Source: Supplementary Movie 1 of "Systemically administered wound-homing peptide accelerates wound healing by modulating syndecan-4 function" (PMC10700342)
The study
The authors work with CAR (CARSKNKDC), a short cyclic peptide, already known to home to blood vessels in injured tissue when injected and to need heparan sulfate proteoglycans to bind cells. They test what the peptide itself does in mouse skin wounds and in cultured cells.

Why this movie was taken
It is a scratch wound assay on HaCaT cells, a human keratinocyte line, with no gene knockdown. A near-confluent monolayer on fibronectin was scratched with a pipette tip, washed, and filmed in medium with 1% serum. Three panels side by side, labelled in the frames: NIL (vehicle only), CAR (10 µg/ml CAR peptide) and mCAR (10 µg/ml mutant peptide, CAQSNNKDC, which has almost no homing activity; control). Time-lapse brightfield through a 10x objective, with no fluorescent marker; cell sheets lie above and below the cell-free gap in each panel. One frame every 10 min, 21 h in total. No clock or scale bar is printed in the frames shown.

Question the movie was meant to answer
How do the cell sheets and the gap between them behave over time in each of the three conditions, and do the conditions differ?

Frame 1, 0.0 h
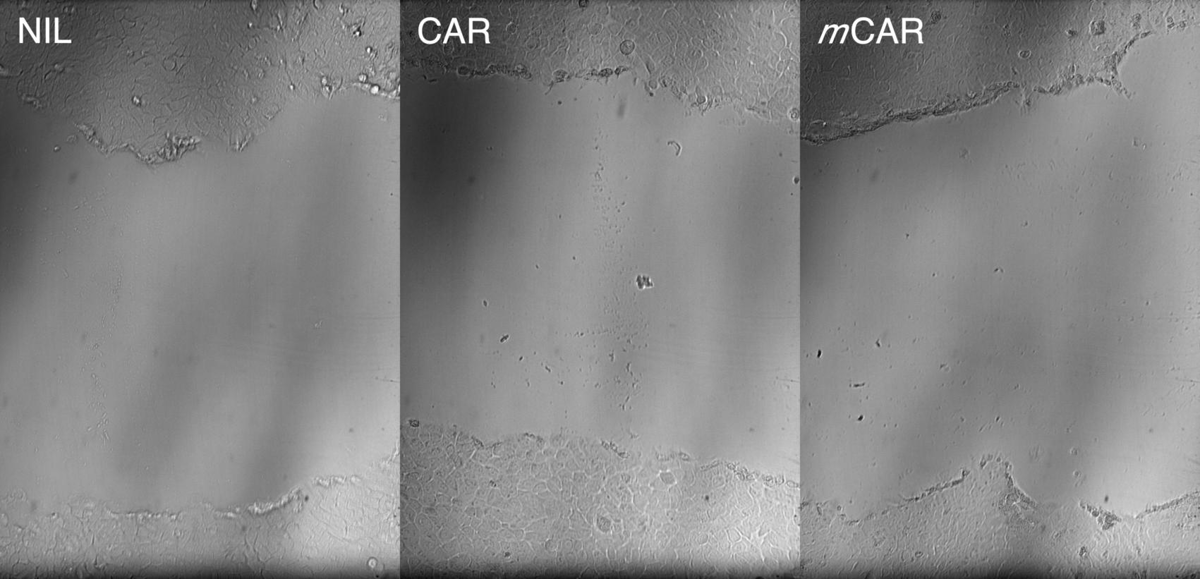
HaCaT keratinocytes form an epithelial sheet whose cells hold one another through cadherin junctions and grip the fibronectin below through integrins. Losing neighbours on one side normally makes edge cells polarise, extend Rac-driven lamellipodia and crawl into the space, pulling on followers that remain attached. Heparan sulfate proteoglycans such as syndecans help cells bind fibronectin and growth factors, so a peptide that binds cells through heparan sulfate could plausibly alter this migration. The experiment asks whether CAR does so, with mCAR controlling for simply adding a similar peptide. Low serum limits growth, but does not exclude cell division, as a contribution to closure.

At this moment the sheets are freshly wounded and have not visibly begun to advance. In all three conditions the margins are ragged, with thick, crumpled ridges that are probably torn or retracted cells, and no broad lamellipodia are resolved ahead of them. The wound floor holds only scattered remnants, probably cell fragments, so any later cover should come from the margins. Behind the edge the cells remain packed, most clearly as cobblestones in the lower CAR sheet. The CAR gap starts slightly narrower than mCAR's over much of its width, and the margins are uneven, so advance from each starting edge is a fairer comparison than time to closure.

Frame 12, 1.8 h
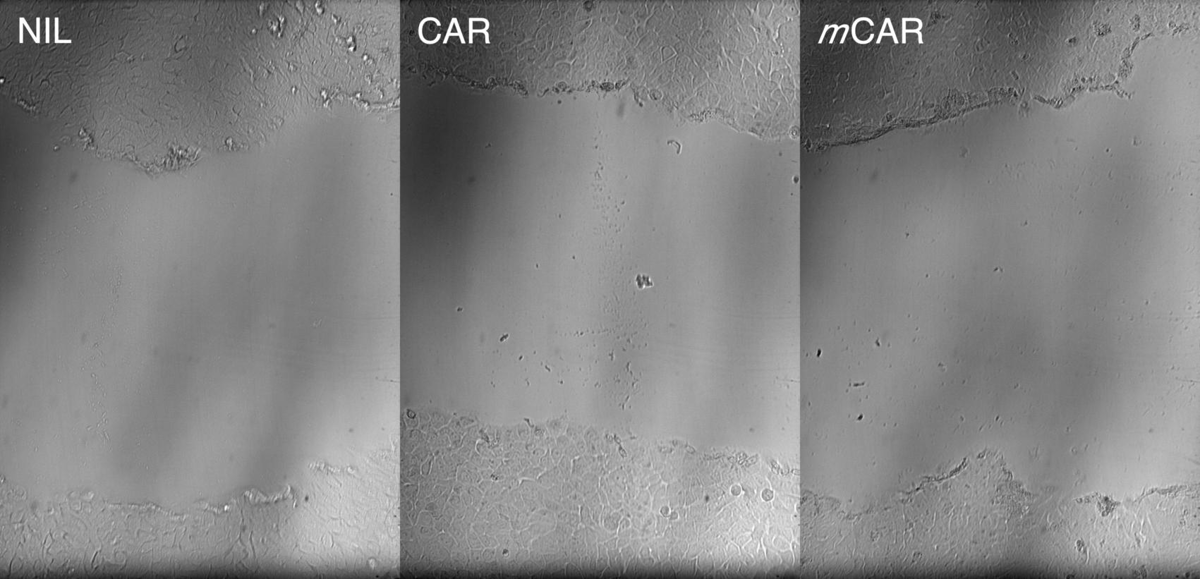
The keratinocytes have begun to advance as connected sheets within two hours of wounding. This is early enough that spreading and crawling probably drive it, using cytoskeleton and integrins already in place, rather than growth. Debris on the wound floor stays fixed, so the edge movement is real and not stage drift.

Both CAR margins move inward by a modest amount. Along much of the lower one the crumpled rim gives way to a softer border of packed cells, suggesting that living edge cells are spreading past or under damaged remnants. The NIL edges advance about as far, still carrying clumps of rim material. The mCAR edges move slightly less, and much of their thick ridge persists. Each gap has lost only about 5–7% of its width, so these differences are small and scratch damage could explain them.

The sheet is not resting: a cell in the lower CAR sheet rounds up, shows a dark bar that is probably its metaphase plate, and splits into two by 1.8 h. Others nearby are still round, some probably in mitosis too. One division adds almost nothing to the front, and no cells have settled in the gap, so closure still comes from the margins.

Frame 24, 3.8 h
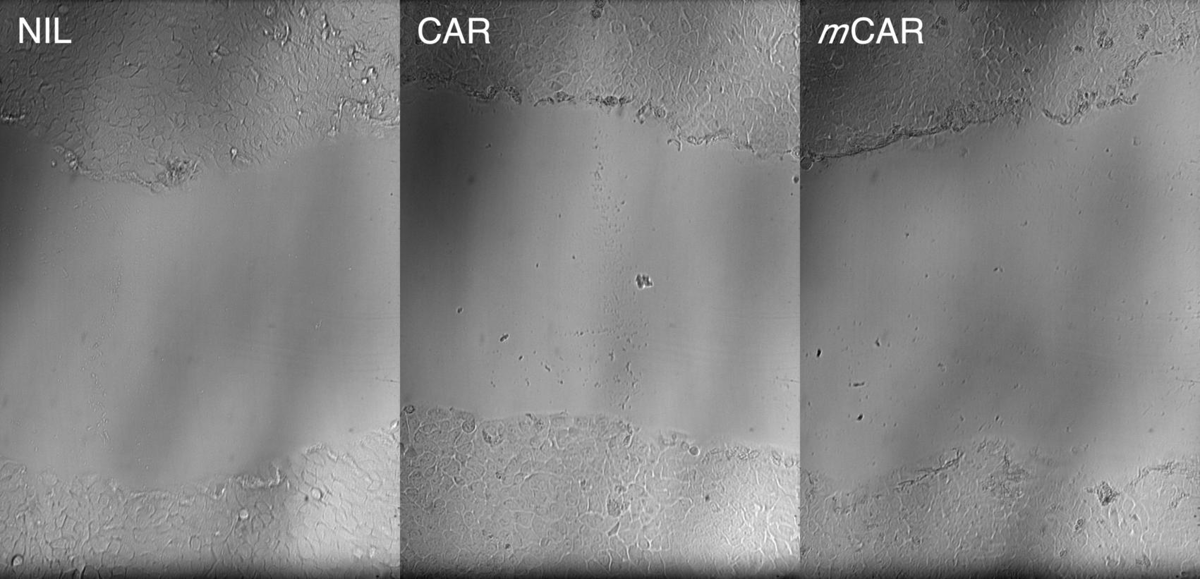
All three sheets keep advancing as continuous fronts, as expected if edge cells crawl while still attached to the cells behind, but the peptide-free and mutant-peptide sheets now outpace CAR. NIL and mCAR gather speed and each gap loses about a tenth of its width, roughly twice the distance CAR covers. HaCaT migration on fibronectin therefore needs no CAR to start, and CAR gives no early advantage here. Clumps on NIL's upper edge travel with the sheet, so cells behind the margin move too.

CAR's upper margin has reached a curved fragment that lay ahead of it on the wound floor, so cells are claiming new substrate. Its lower front is now a fairly smooth border of packed, spread cells, but inward movement of the cells behind it falls away after about 3 h. mCAR speeds up as its crumpled ridge breaks up and cells appear in the recess beside the lower peak. The ridge may have been holding cells back, making scratch damage a likely reason for its slow start.

One rounded cell in the lower CAR sheet divides into two by 2.3 h, while another at the margin stays round without dividing. No scout cells detach, suggesting that cell junctions hold.

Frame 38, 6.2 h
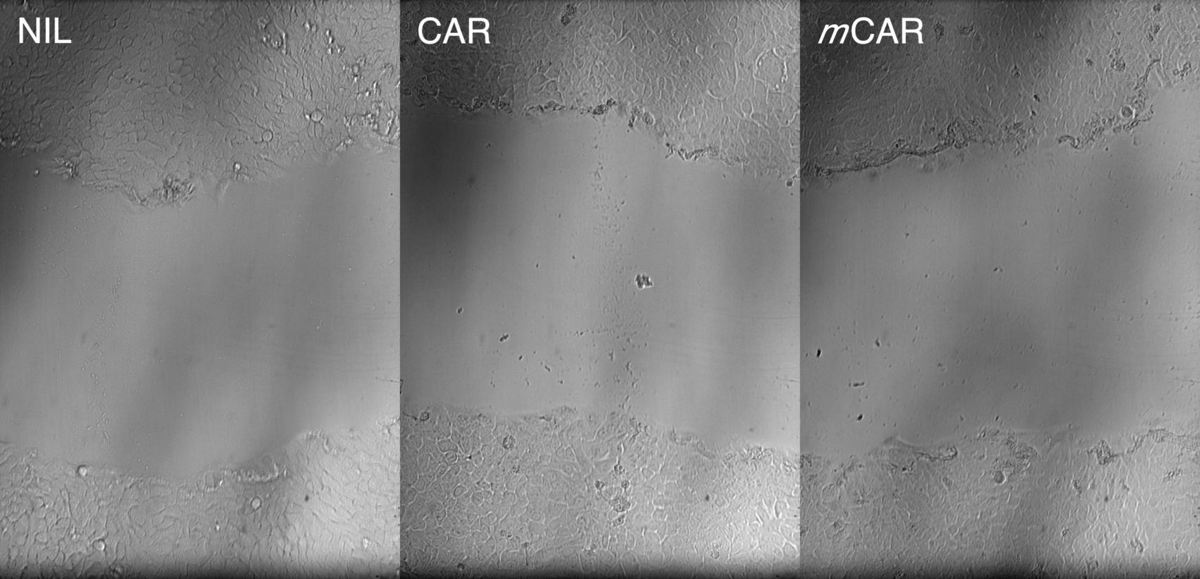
The sheets keep closing collectively, with mCAR now fastest and CAR slowest, while CAR's cells begin to move along the wound rather than into it. Behind CAR's two margins the cells stream sideways in opposite directions, upper and lower sheets sliding past each other, with speeds that rise through the interval to exceed their inward movement several-fold in places. Neither control shows such a flow, and floor debris stays fixed. Confluent HaCaT sheets can move in long-range coordinated streams even without a wound edge (PMC6131553), so CAR's cells are motile but not yet aimed at the gap. Whether the peptide causes the stream is unknown.

mCAR's gap loses about 15% of its width, roughly twice NIL's share. Its lower front reshapes: cells in the recess beside the peak move forward more than the peak does, so the front straightens, and smooth, thin margins, probably broad lamellipodia, reach past parts of the crumpled ridge. In other epithelia, concave edges can catch up through actomyosin cables as well as crawling; brightfield cannot separate the two. The early lag was therefore temporary, which favours scratch damage over slowing by the peptide.

Isolated cells round up briefly, and one in the lower CAR sheet appears as a close pair by 4.5 h, probably daughters. The fronts stay cohesive.

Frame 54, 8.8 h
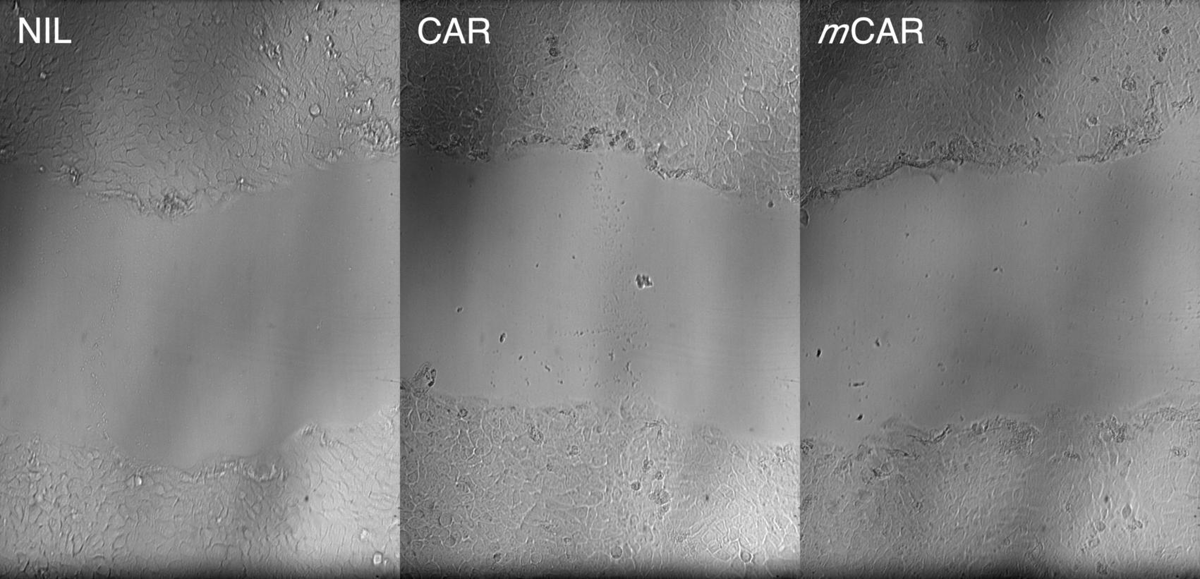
CAR's upper sheet abruptly speeds up and turns into the wound, the first marked difference between conditions. At about 7 h its inward speed roughly trebles, and over the interval it covers about twice the distance of either mCAR edge and three times NIL's. Cells well behind the edge accelerate at the same time and reach the same speed, so the whole sheet responds through intact junctions rather than front cells merely stretching. This is an acceleration, not just persistence. If CAR is responsible, it might act through heparan sulfate proteoglycans such as syndecan-4, which in fibroblasts helps fibronectin activate Rac (PMC3202633) and steers integrin recycling (PMC3605578). The movie does not test this.

CAR's lower cells are just as fast but still move mostly along the wound: clumps drift sideways several times farther than inward, and one enters the field along the margin. The slow advance of that front therefore reflects direction, not immobility.

mCAR's margins advance steadily with thin, lamella-like borders past the ridge, and NIL slows. CAR has only drawn level with the controls in share of gap closed. Two rounded NIL cells behind the lower margin each divide into two, by 8.3 and 8.5 h, so division is not peculiar to CAR and is too rare to drive closure.

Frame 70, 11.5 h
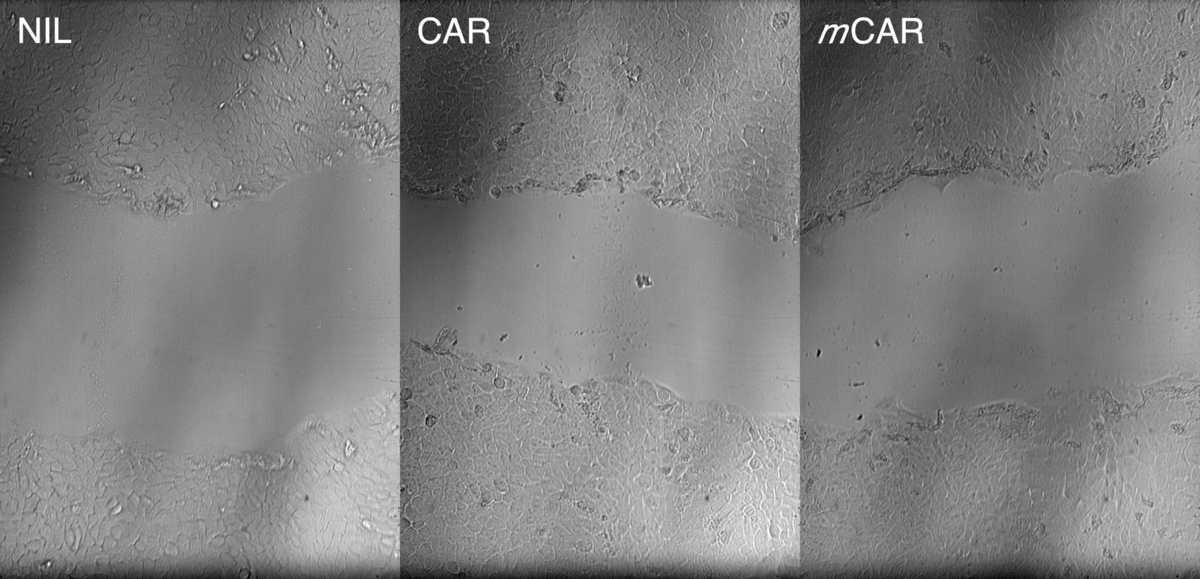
CAR's keratinocytes now advance quickly from both sides, because the lower sheet swings from streaming along the wound to moving into it. Its inward speed rises severalfold while its sideways drift falls, so the cells are mainly being redirected, perhaps by polarising toward free substrate. The lower front's left part moves most, carrying its flap inward, while a smooth, convex lamella spreads farther along and cells cover small debris on the wound floor. The upper front keeps its new pace, and the cells and clumps behind it travel as far as the edge. CAR's gap loses nearly a third of its width.

mCAR loses about half as much distance and NIL only about a fifth as much; NIL's upper edge is almost still at its centre. CAR now overtakes mCAR in share of gap closed, about 53% against 46%. A sequence-dependent effect becomes more likely, perhaps through stronger heparan sulfate engagement promoting protrusion and adhesion turnover; that mechanism is a guess, and this is one field per condition.

A cell on CAR's lower front rounds up and splits into two by 10.5 h, and the daughters flatten back into the sheet within minutes. Another edge cell stays round for about an hour without dividing, so not all rounding is mitosis.

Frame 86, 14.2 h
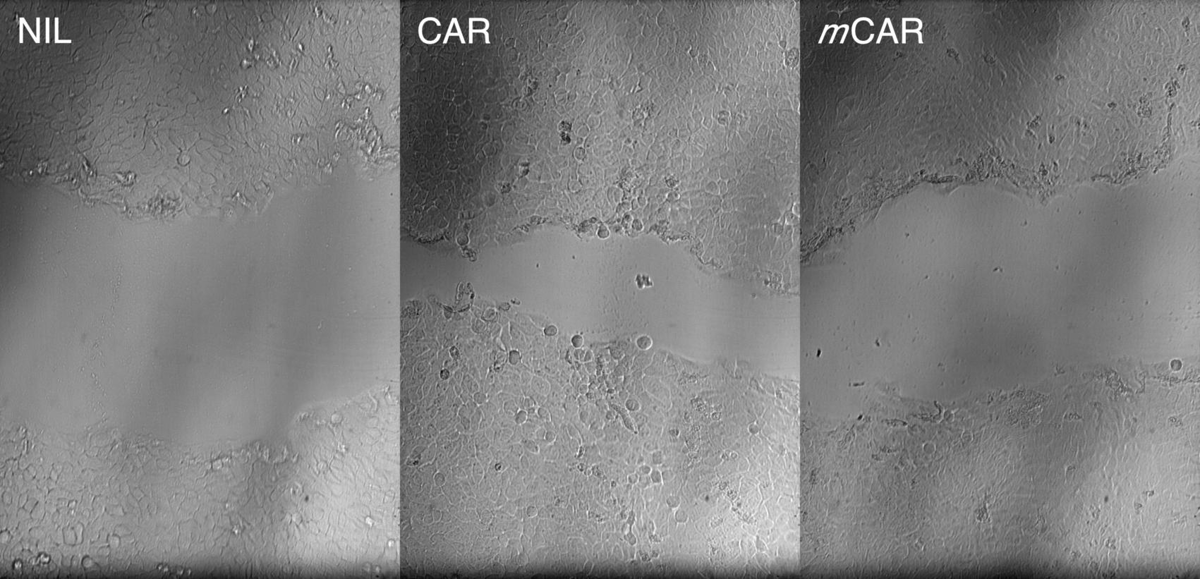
CAR's keratinocytes now close their wound much faster than either control, with both fronts moving inward at similar speed. Together they run about one and a half times faster than either control moved at its own peak, so CAR's advantage is real speed as well as persistence. The gap loses more than half its width, about equally along its length, and is narrowest at the left, where the flap on the lower front nears the opposing edge without touching it. Contact inhibition has therefore not yet had a chance to stop the fronts. Cells well behind both edges travel almost as far as the edges, so followers keep moving with leaders; debris on the open floor stays put.

NIL's fronts are nearly stationary and the cells behind them have almost stopped, while mCAR loses about an eighth of its gap. The case for a sequence-dependent effect strengthens, still in one field each.

Rounded cells multiply in CAR's lower sheet and along its front. Some round up and disappear within about an hour, consistent with mitosis, although loosened adhesion or stress could also contribute. Division may add cells, but coordinated movement of existing cells better explains the speed.

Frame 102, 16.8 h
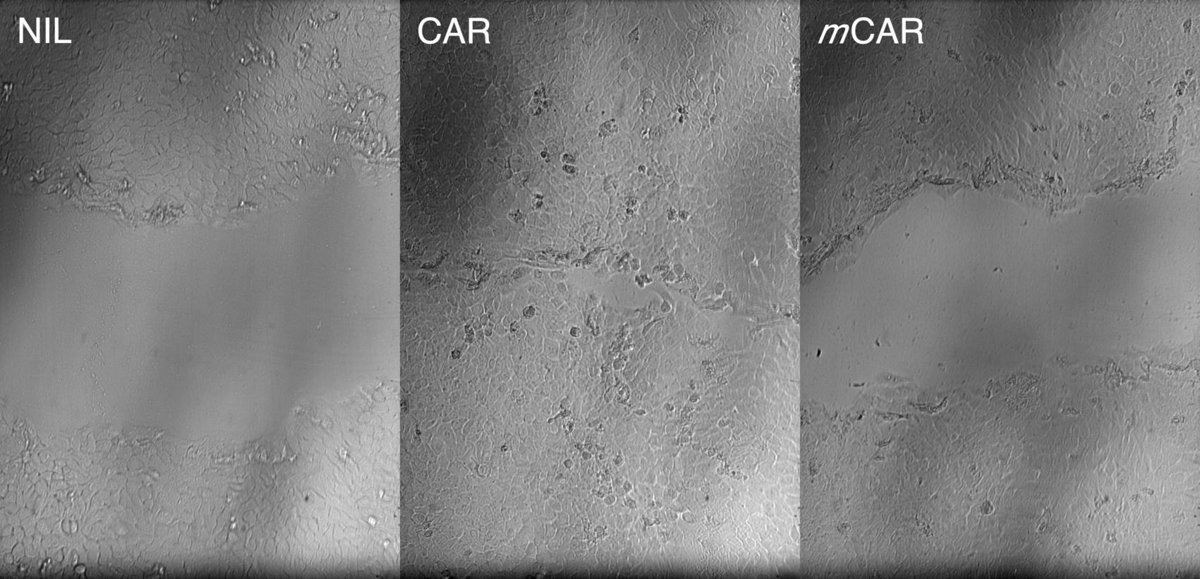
CAR's keratinocytes have met across most of the wound, and the separate fronts are becoming one sheet. The margins first touch in the left part, by about 15.5 h, and contact then extends inward. The right part narrows to a seam by 16.8 h, leaving a small central pocket. Both fronts contribute, and the upper one now reaches the fixed clump on the wound floor. Cells near the edges keep moving at close to their earlier pace, but those deeper in both sheets slow to roughly half to two-thirds of their earlier speed as contact spreads. Smooth, ridge-like borders mark the seam and neither sheet visibly overruns the other, consistent with contact inhibition. New cadherin junctions probably form there, though brightfield cannot show them.

Two large round cells on CAR's lower front each become two smaller adjoining cells by 15.0 h, confirming mitosis for at least some of the rounding. Such events remain too few to explain the speed.

NIL's fronts barely move, while mCAR's creep in about twice as far and close about an eighth of the remaining gap; both wounds stay open. The deeper cells in both controls have nearly stopped although no opposing cells have been met, so contact inhibition across the gap cannot be why they slow.

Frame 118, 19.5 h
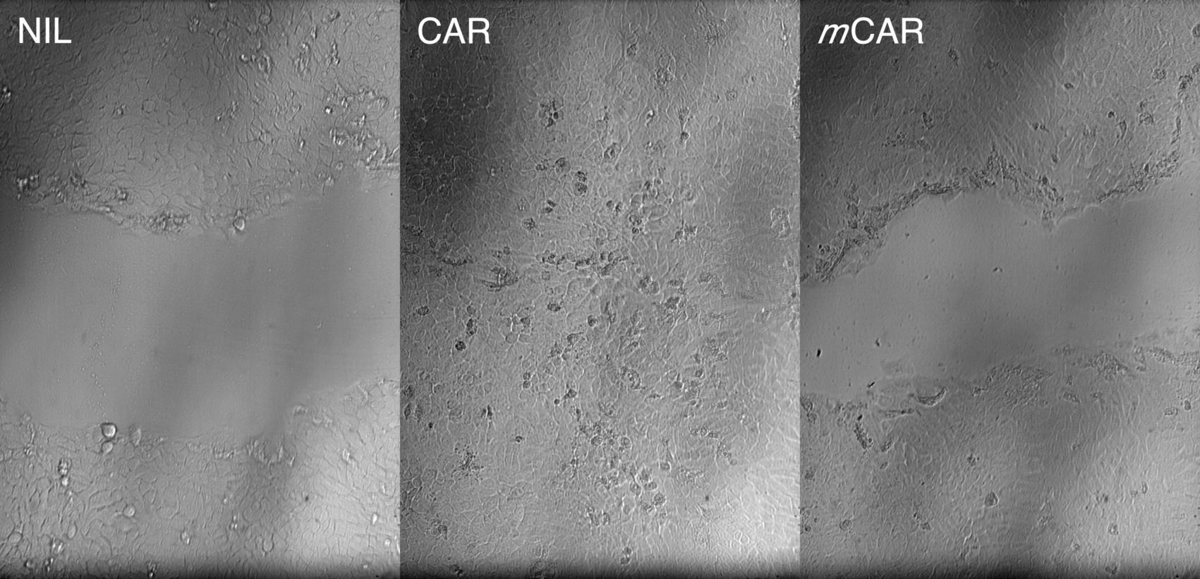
CAR's keratinocytes complete their sheet: the central pocket shrinks from its borders and no clear opening remains by about 18.2 h. Lamella spreading probably fills it, although a contractile rim could help. The seam then fades into packed cells, with fragments marking its former line and a faint join persisting at the right. New cell-cell junctions are probably maturing across it.

Both CAR sheets lose speed progressively rather than stopping at once: cells still move toward the seam at 17 h and are almost still soon after 19 h. That timing fits contact and crowding restraining migration once opposing cells meet, so CAR does not appear to keep the sheet pushing forward after closure. More rounded cells cluster in both CAR sheets; mitosis, crowding or loosening could explain them.

NIL's fronts remain nearly stationary and several cells round up late. mCAR still creeps inward, losing about a tenth of its remaining gap, while material along its lower rim folds. Both wounds stay open, so CAR closes first, but one field cannot establish how general this is.

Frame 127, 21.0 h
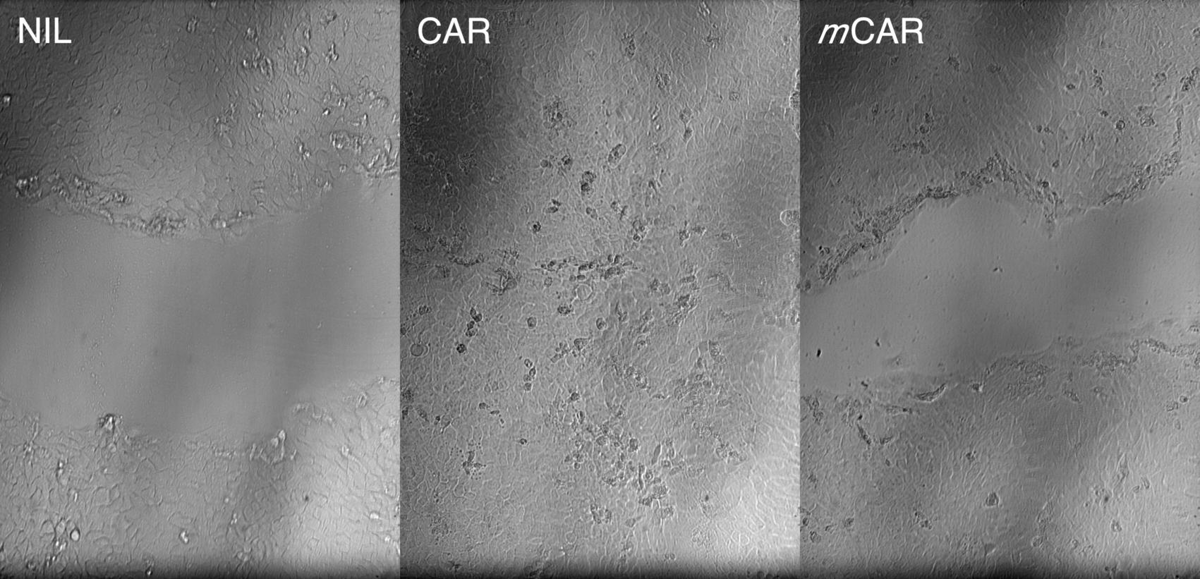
CAR's keratinocytes have settled into a closed sheet. No gap reopens, and clumps on both sides of the old seam barely shift, which supports contact restraint outlasting first touch. Fragments still mark part of the join, probably remnants carried in by the fronts rather than an unsealed opening. Rounded cells thin out beside the seam: one small group flattens away by about 20.0 h, while a large cell rounds up at the seam near 20.7 h. This turnover favours mitosis over lasting detachment for some of them, though the dense cluster lower down persists.

NIL's fronts remain almost stationary. A round cell on its lower margin breaks into an irregular, granular clump by 20.3 h, perhaps dying, while another deeper in that sheet becomes a close pair at about 20.2 h and probably divides. mCAR's margins gain only a little.

At 21 h, only CAR's wound is closed; NIL keeps about 55% of its starting gap and mCAR about 34%. CAR's sheets trailed both controls until about 6 h, then sped up while the others slowed, so CAR probably drives a late phase of fast, wound-directed migration rather than its start. One field per condition cannot establish that, nor whether heparan sulfate is involved.

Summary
HaCaT keratinocytes close a scratch as connected sheets. Edge cells spread and crawl over fibronectin, while followers, probably held by cadherin junctions, move with them. All three conditions advanced by 1.8–3.8 h without detached scouts, so migration starts without CAR. CAR was then the slowest: at 6 h its gap was still about 82% of its start, against 76% in NIL and 73% in mCAR. Its cells were instead streaming along the wound, upper and lower sheets in opposite directions. The upper sheet turned inward and roughly trebled its speed at about 7 h; the lower followed at about 9–11 h. CAR overtook both controls by 11.5 h, first touched at about 15.5 h and had no clear gap by about 18.2 h. Its sheets slowed as contact spread, were almost still after 19 h, and the join held to 21 h. Cells divided in CAR and NIL from early on, but too rarely to explain the speed. NIL lost about 45% of its gap and mCAR about 66%; both stayed open.

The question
CAR's sheets closed the wound within about 18 h, while NIL and mCAR advanced, slowed and stayed open at 21 h. The conditions therefore differ clearly in these fields, but only late. The 6.2 h frame shows CAR behind, 8.8 h its upper sheet accelerating, 11.5 h the divergence, 16.8 h near-complete contact, and 21.0 h the final contrast. CAR's gap started 6–11% narrower, but having fallen behind in share closed by 6 h it cannot owe closure to a head start. mCAR's failure to match CAR favours a sequence-dependent effect, although mCAR closed more than NIL here. One field per condition gives no measure of variation. The paper's companion movies help: control-knockdown sheets again closed almost fully only with CAR, whereas CAR sheets lacking syndecan-4 or ARF6 stayed open. This movie alone does not test heparan sulfate's role.

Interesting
1. CAR seems to act late, raising speed as well as prolonging migration: its sheets reached about one and a half times the best speed of either control. I am confident of the timing here, less of the cause; a control-knockdown companion diverged late too. Adding or washing out CAR at different times, with replicate edge tracking, would test whether the delay is the peptide's or the sheet's.

2. CAR's cells streamed along the wound in opposite directions before turning into it, and the controls did not. The flow is clear; whether CAR induces it, or this field simply sat in a large swirl, is not. Confluent HaCaT sheets can stream without a wound (PMC6131553). Wide-field velocity maps in replicate wells, with Golgi or Rac reporters for polarity, would separate raised motility from late orientation.

3. CAR's sheets stop after meeting, but the controls' deeper cells nearly stop by about 14 h with the gap still open. Contact may restrain CAR, yet something else limits NIL and mCAR, perhaps fading growth-factor or integrin signalling. I am fairly confident of the motion. Re-scratching closed CAR sheets, or adding CAR or EGF to stalled controls, would distinguish these. Rounded cells and dark clusters also accumulate in CAR; some divide, and histone and caspase reporters would show the fate of the rest.

